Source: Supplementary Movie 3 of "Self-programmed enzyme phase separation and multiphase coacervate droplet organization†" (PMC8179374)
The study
The authors work in a cell-free system, as a model for membraneless organelles. They mix oppositely charged molecules that can separate from water as liquid droplets (coacervates), and use the enzyme glucose oxidase (GOx) as one of the components. GOx converts glucose to gluconolactone, which becomes gluconic acid and acidifies unbuffered solution.

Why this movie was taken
It follows a mixture of two polyion pairs, GOx with DEAE-dextran (a cationic polysaccharide) and ATP with poly-L-lysine, set to about pH 10.2 and given 25 mM glucose. Loading a sealed, passivated glass chamber took about 2 min after glucose addition. Single-panel, greyscale optical microscopy, ×63 oil lens, with no fluorescent label described. One frame every 10 s; printed clock (min:s) from 00:00 to 56:40. Scale bar 20 µm.

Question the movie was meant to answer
Do the number, size, shape or internal appearance of the droplets change over time after glucose is added, and if so how and when?

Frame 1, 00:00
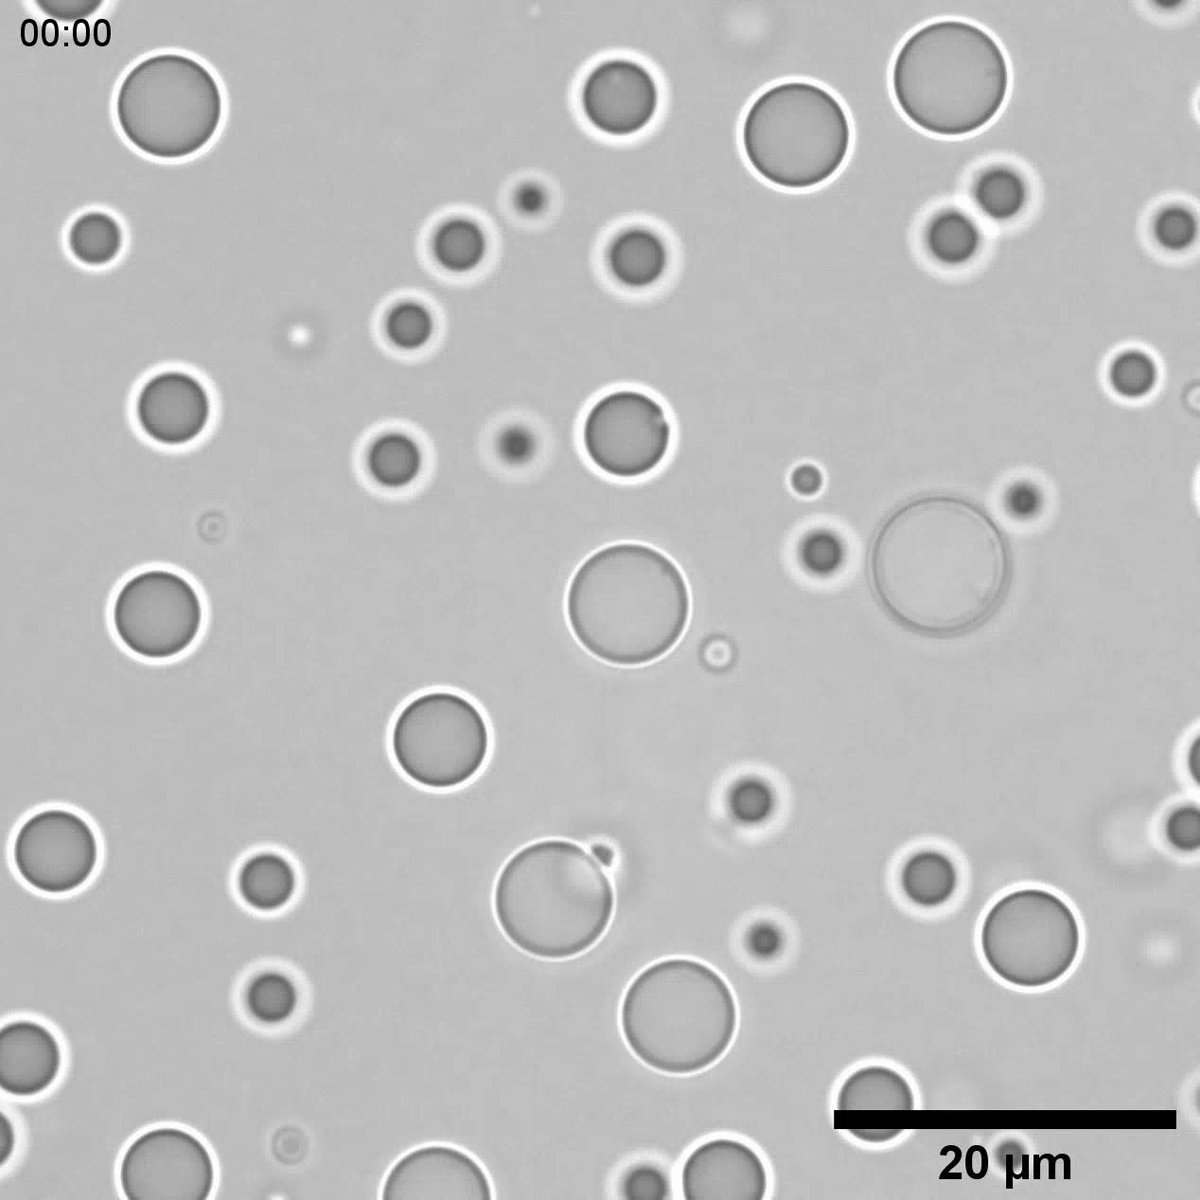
The system is a minimal, cell-free model of membraneless organelles, in which oppositely charged polymers condense into liquid droplets and the enzyme in one pair can alter the pH that controls their attraction. GOx is acidic, so it is strongly anionic at high pH and can pair with DEAE-dextran, while ATP pairs with poly-L-lysine. Near pH 10.2 both polycations have probably lost part of their charge as their amines deprotonate. As GOx oxidises glucose with oxygen, gluconic acid should recharge these amines and strengthen both pairs, but enough acid would eventually neutralise GOx and weaken its own pair. The experiment asks whether this internally generated pH drift makes droplets form, grow, dissolve or reorganise.

Droplets already exist at clock 00:00, roughly 2 min after glucose addition, so this is not a pre-reaction state. They are most simply ATP/poly-L-lysine: in a companion movie of GOx and DEAE-dextran alone with the same glucose, though less enzyme, the solution is still clear at this clock time, and the movie's legend names the starting droplets as ATP/poly-L-lysine. About forty complete discrete spheres, mostly 2–8 µm across, indicate a liquid phase rounded by interfacial tension. Most interiors look uniform, with no clear second phase nested inside. One droplet has a small body attached to its rim, and another has a nick in its margin; either could be a tiny second phase, debris or incomplete fusion. Differences in darkness partly reflect droplet size and focal height.

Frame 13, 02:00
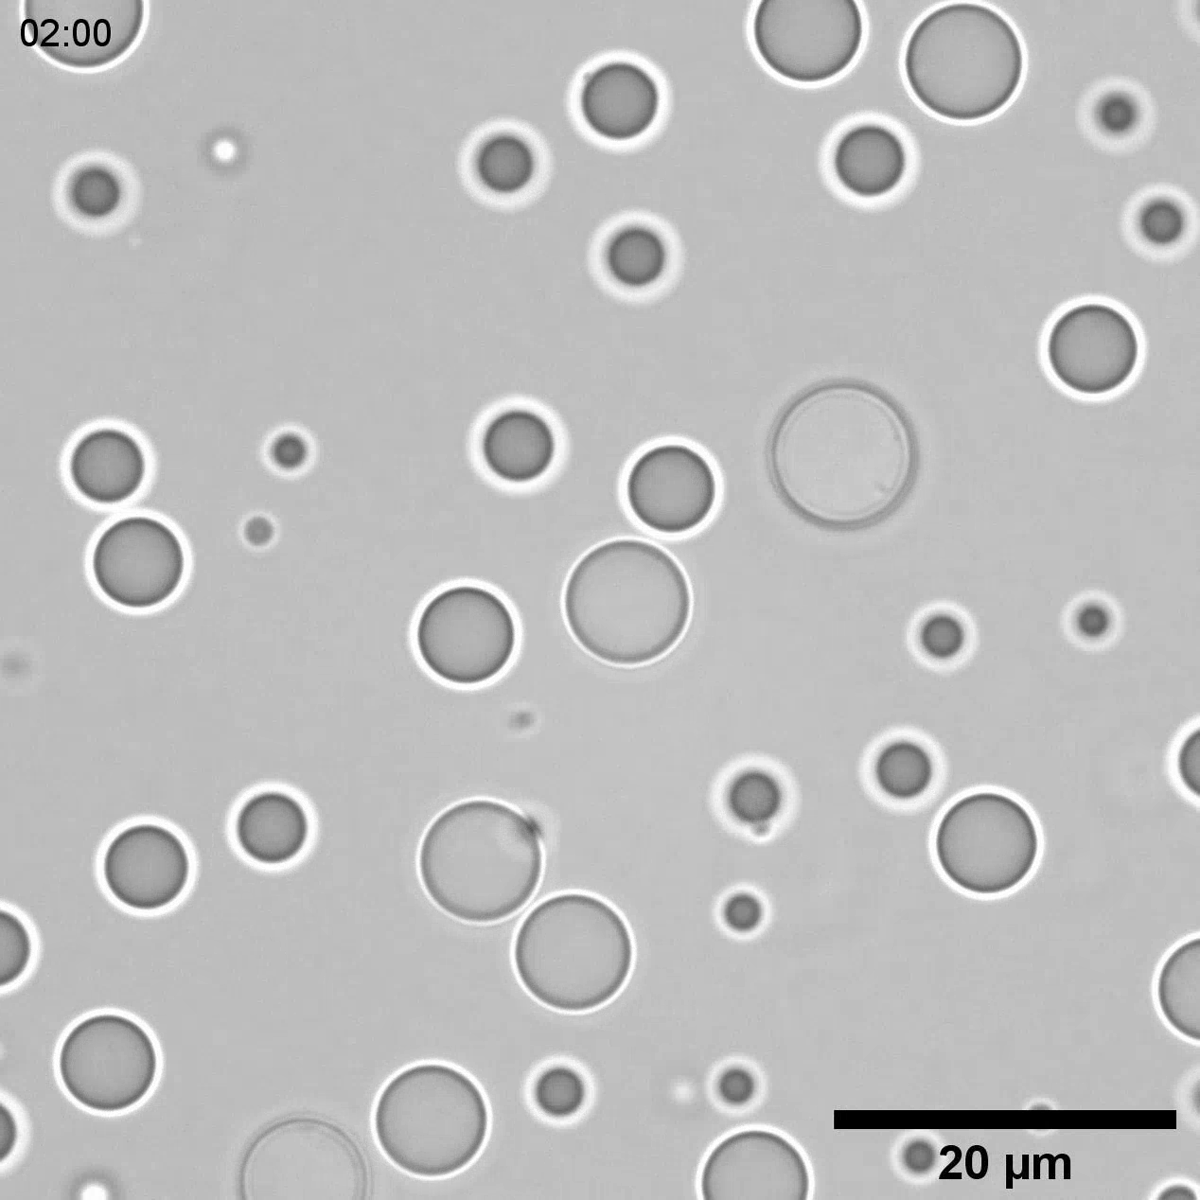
The droplets are coarsening by coalescence: liquid coacervates meet by diffusion or gentle drift, fuse, and relax into a single sphere, lowering their total interfacial area. The touching pair of roughly 2.8 µm droplets above the large pale one is a single sphere of about 4 µm by 00:10. Adding their volumes predicts about 3.6 µm; the excess could be a change in focal height, so this one merger cannot rule slight condensation in or out. Other small pairs merged similarly by 00:40, 01:00 and 02:00, each rounding within one or two 10-s intervals, which implies a fluid material.

Proximity does not guarantee fusion: two large neighbours have stayed close to or in contact since about 01:00 without merging, perhaps because a solvent film drains slowly between them or they sit at different heights. The nick disappeared by 00:40, while the rim body persists.

No droplet visibly dissolves or gains a lasting internal phase; the bright patch in the large droplet at 01:40 was transient, probably a particle passing out of focus. Three unmerged droplets that can be followed continuously widen by only about 0.1 µm, so any acidification so far has had little effect beyond ordinary coarsening.

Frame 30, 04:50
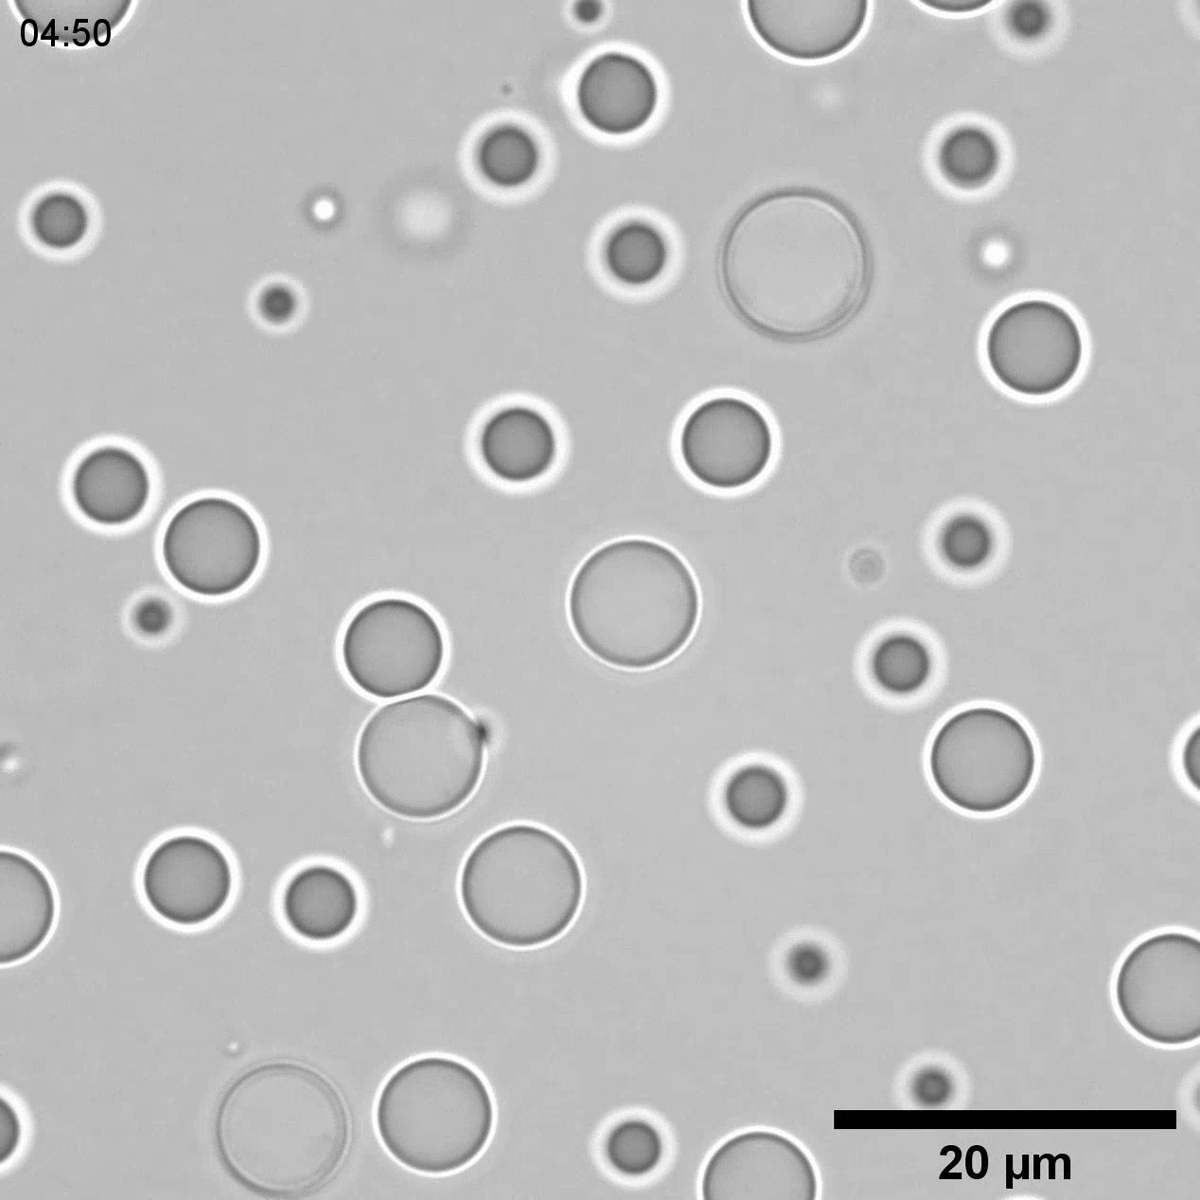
The system is still coarsening by coalescence, while unmerged droplets also widen slowly. By 03:00 a droplet about 6 µm wide has probably absorbed a 4 µm neighbour, and by 04:20 two droplets in contact at the left edge have become one larger sphere. Three isolated droplets, followed from the start, have each gained 0.2–0.3 µm smoothly (about 7.1 to 7.4, 4.3 to 4.6 and 3.2 to 3.4 µm), with no jump that would mark a merger. Slow condensation from solution, or capture of bodies too small to resolve, would both do this; protonation of poly-L-lysine by the new acid is a plausible driver, though nothing here reports pH.

Contact alone does not commit droplets to fusion. The two large neighbours that lingered together have separated unmerged, so any contact between them was reversible. One of them now presses against another droplet with a slightly flattened boundary, suggesting an undrained solvent film.

Interiors stay uniform, and the dark body on the large droplet's rim persists without spreading. GOx may be making acid, but polycation amines buffer strongly near pH 10, so a change of phase may be delayed.

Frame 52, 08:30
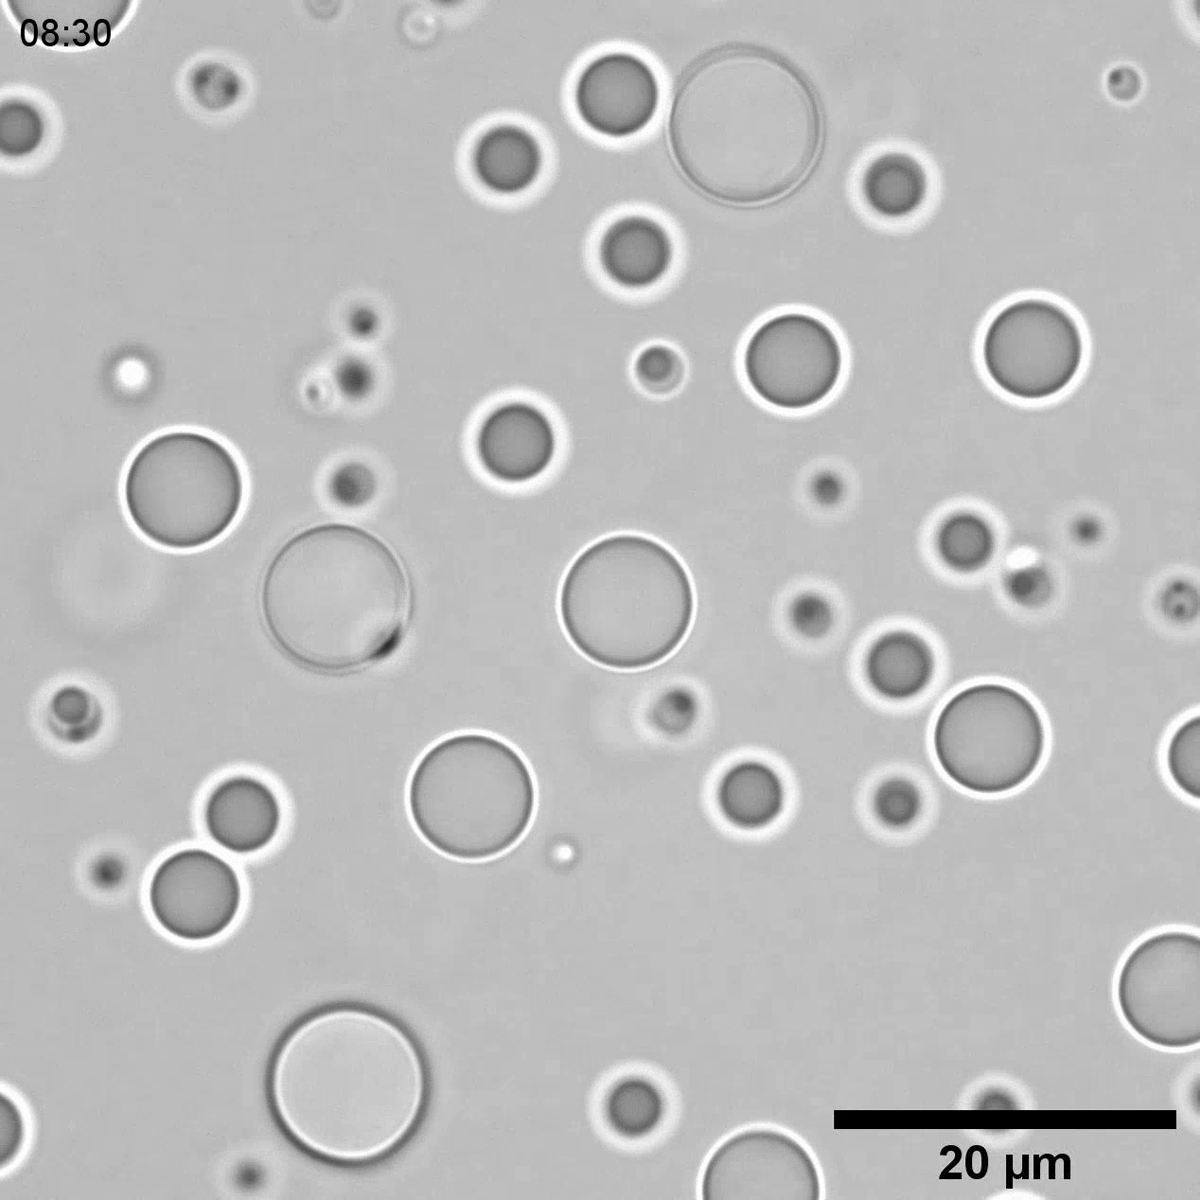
The mixture is becoming multiphase. From about 05:20, small bodies appear in which a dark, rounded core carries a pale cap or sits in a paler matrix; by 06:20 several are in view, and by 08:30 they are scattered among the older, uniform droplets. The compartmented droplet at left keeps its inner bodies from 06:40 while they rearrange, so this is not focus flicker. The dark cores look like the older liquid, so the pale liquid is the new phase. It is probably GOx/DEAE-dextran: in a companion movie of that pair alone with the same glucose, though less enzyme, droplets first appear at about 06:30. Falling pH recharging DEAE-dextran is the plausible driver, but no pH is measured here, and some of these droplets may have settled from above.

Established droplets still coarsen by fusion. The flattened pair merged by 05:00, so its barrier was only temporary; the pair below it merged by 06:20, and the upper-left pair by 08:30. Isolated unmerged droplets keep widening, the central one from about 7.4 to 7.6 µm, suggesting further condensation or capture of tiny droplets. The rim body survived fusion as a dark lens, perhaps a partially wetting second phase, though debris remains possible.

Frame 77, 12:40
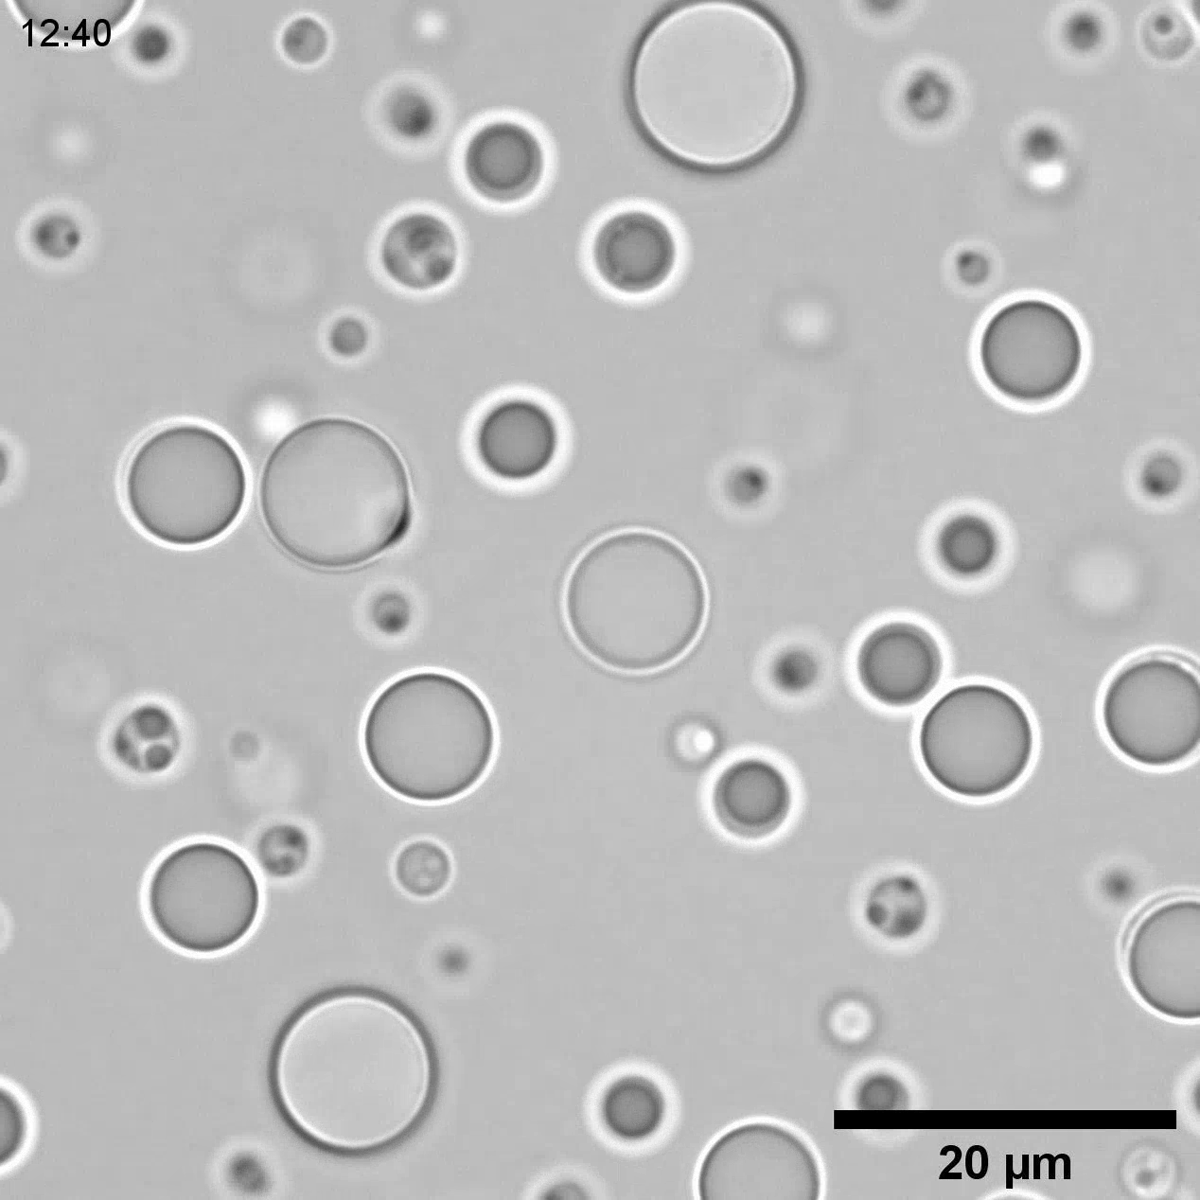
The system's second liquid phase is spreading while the older phase still coarsens. Compartmented droplets have become more numerous and larger; the number of small droplets in view nearly doubled from about 04:00 to 10:00, so new droplets form or settle faster than fusion removes them, and the total starts to fall again by 12:40. The droplet at far left grew from about 3.2 to 3.8 µm and now holds several rounded inclusions. The inclusions move within a paler matrix, as expected for two immiscible liquids.

The new phase also wets old droplets. Near the right edge, a compartmented droplet meets a uniform one at 11:10, spreads over it as a cap at 11:20, and is only a thin crescent by 11:30. The pale matrix is thus the wetting liquid, and the darker inclusions are probably captured older phase. Recharging of a polycation by acid remains a plausible but unmeasured driver.

Coalescence continues. The lower-left pair merged by 09:00, and between 12:00 and 12:20 three touching upper droplets became one sphere of roughly 10 µm in two steps, roughly matching their summed volume. The dark wedge persists, changing position around its droplet's rim.

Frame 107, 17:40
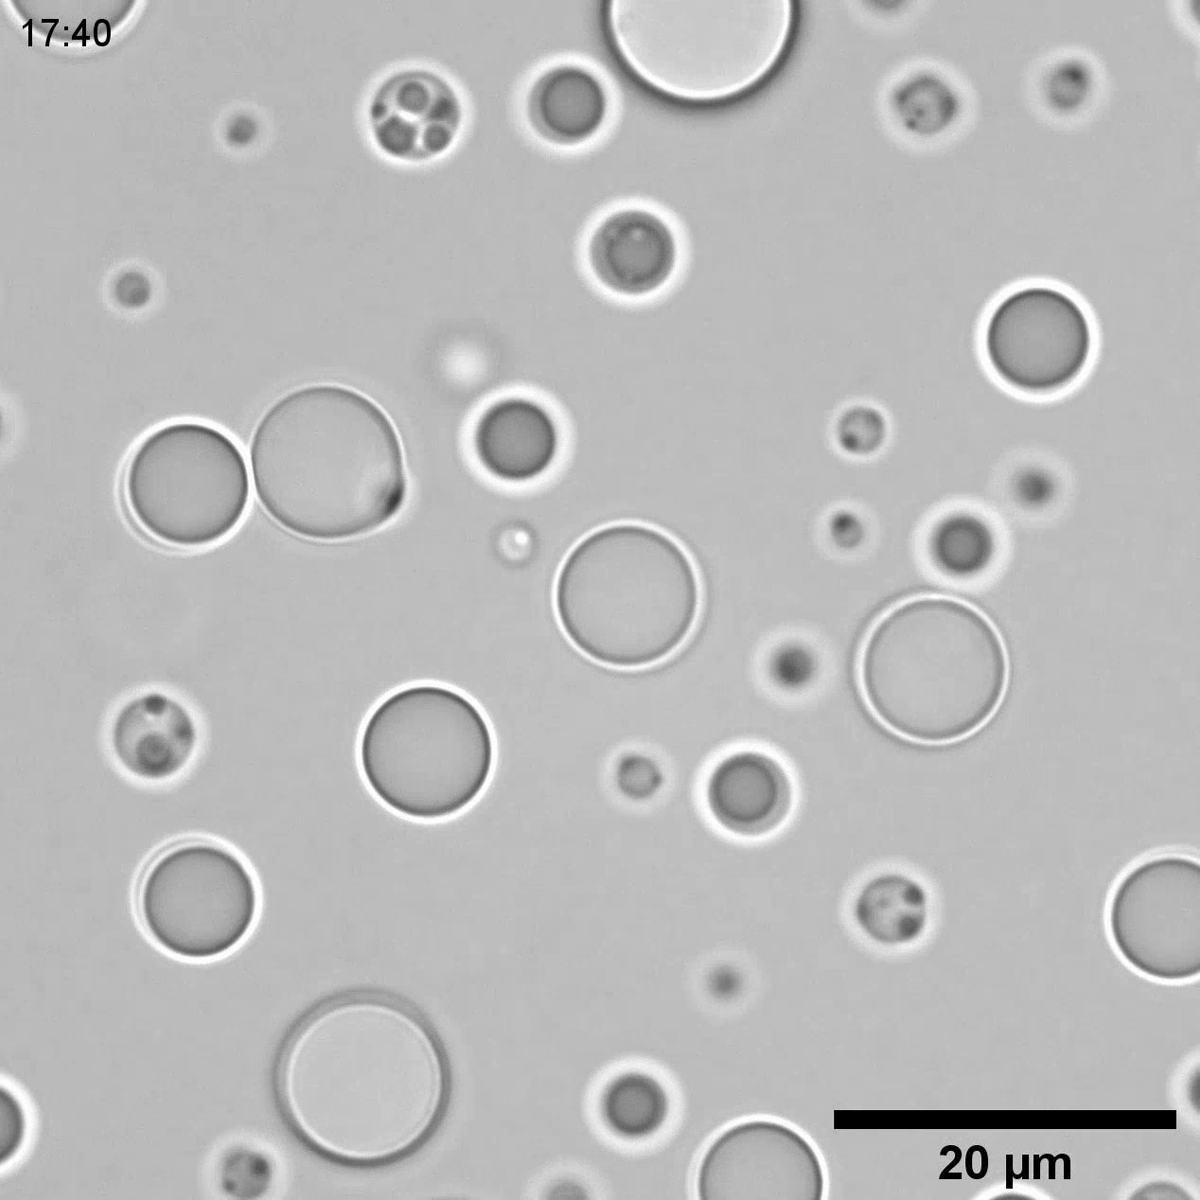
The two liquids are now sorting into core–shell droplets: older, denser droplets become coated by the paler phase, as expected when that phase has an intermediate interfacial tension and wets them. The compartmented droplet touching the uniform one at lower left is gone by 13:00, and a thin crescent then persists around the uniform droplet. Other dense cores also sit off-centre in pale shells.

The compartmented droplets are coarsening too. The upper one widens from about 4.4 to 5.3 µm, mostly at 16:50, when a small neighbour touching it at 16:40 has gone, which supports capture. The left one reaches about 4.7 µm after a small body touching it at 13:00 is gone at 13:10; its dense inclusions still number several and change arrangement from frame to frame, so they have not finished fusing inside the matrix.

Three dense droplets at right merge stepwise into one of about 8.3 µm, two by 15:30 and the third by 16:30. Isolated dense droplets now barely widen, the central one from about 8.0 to 8.1 µm, and fewer small ones remain, so fusion and capture now outweigh visible new condensation. The mobile rim body briefly rounds outward at 16:50, then becomes a wedge again, favouring capillary trapping over fixed attachment.

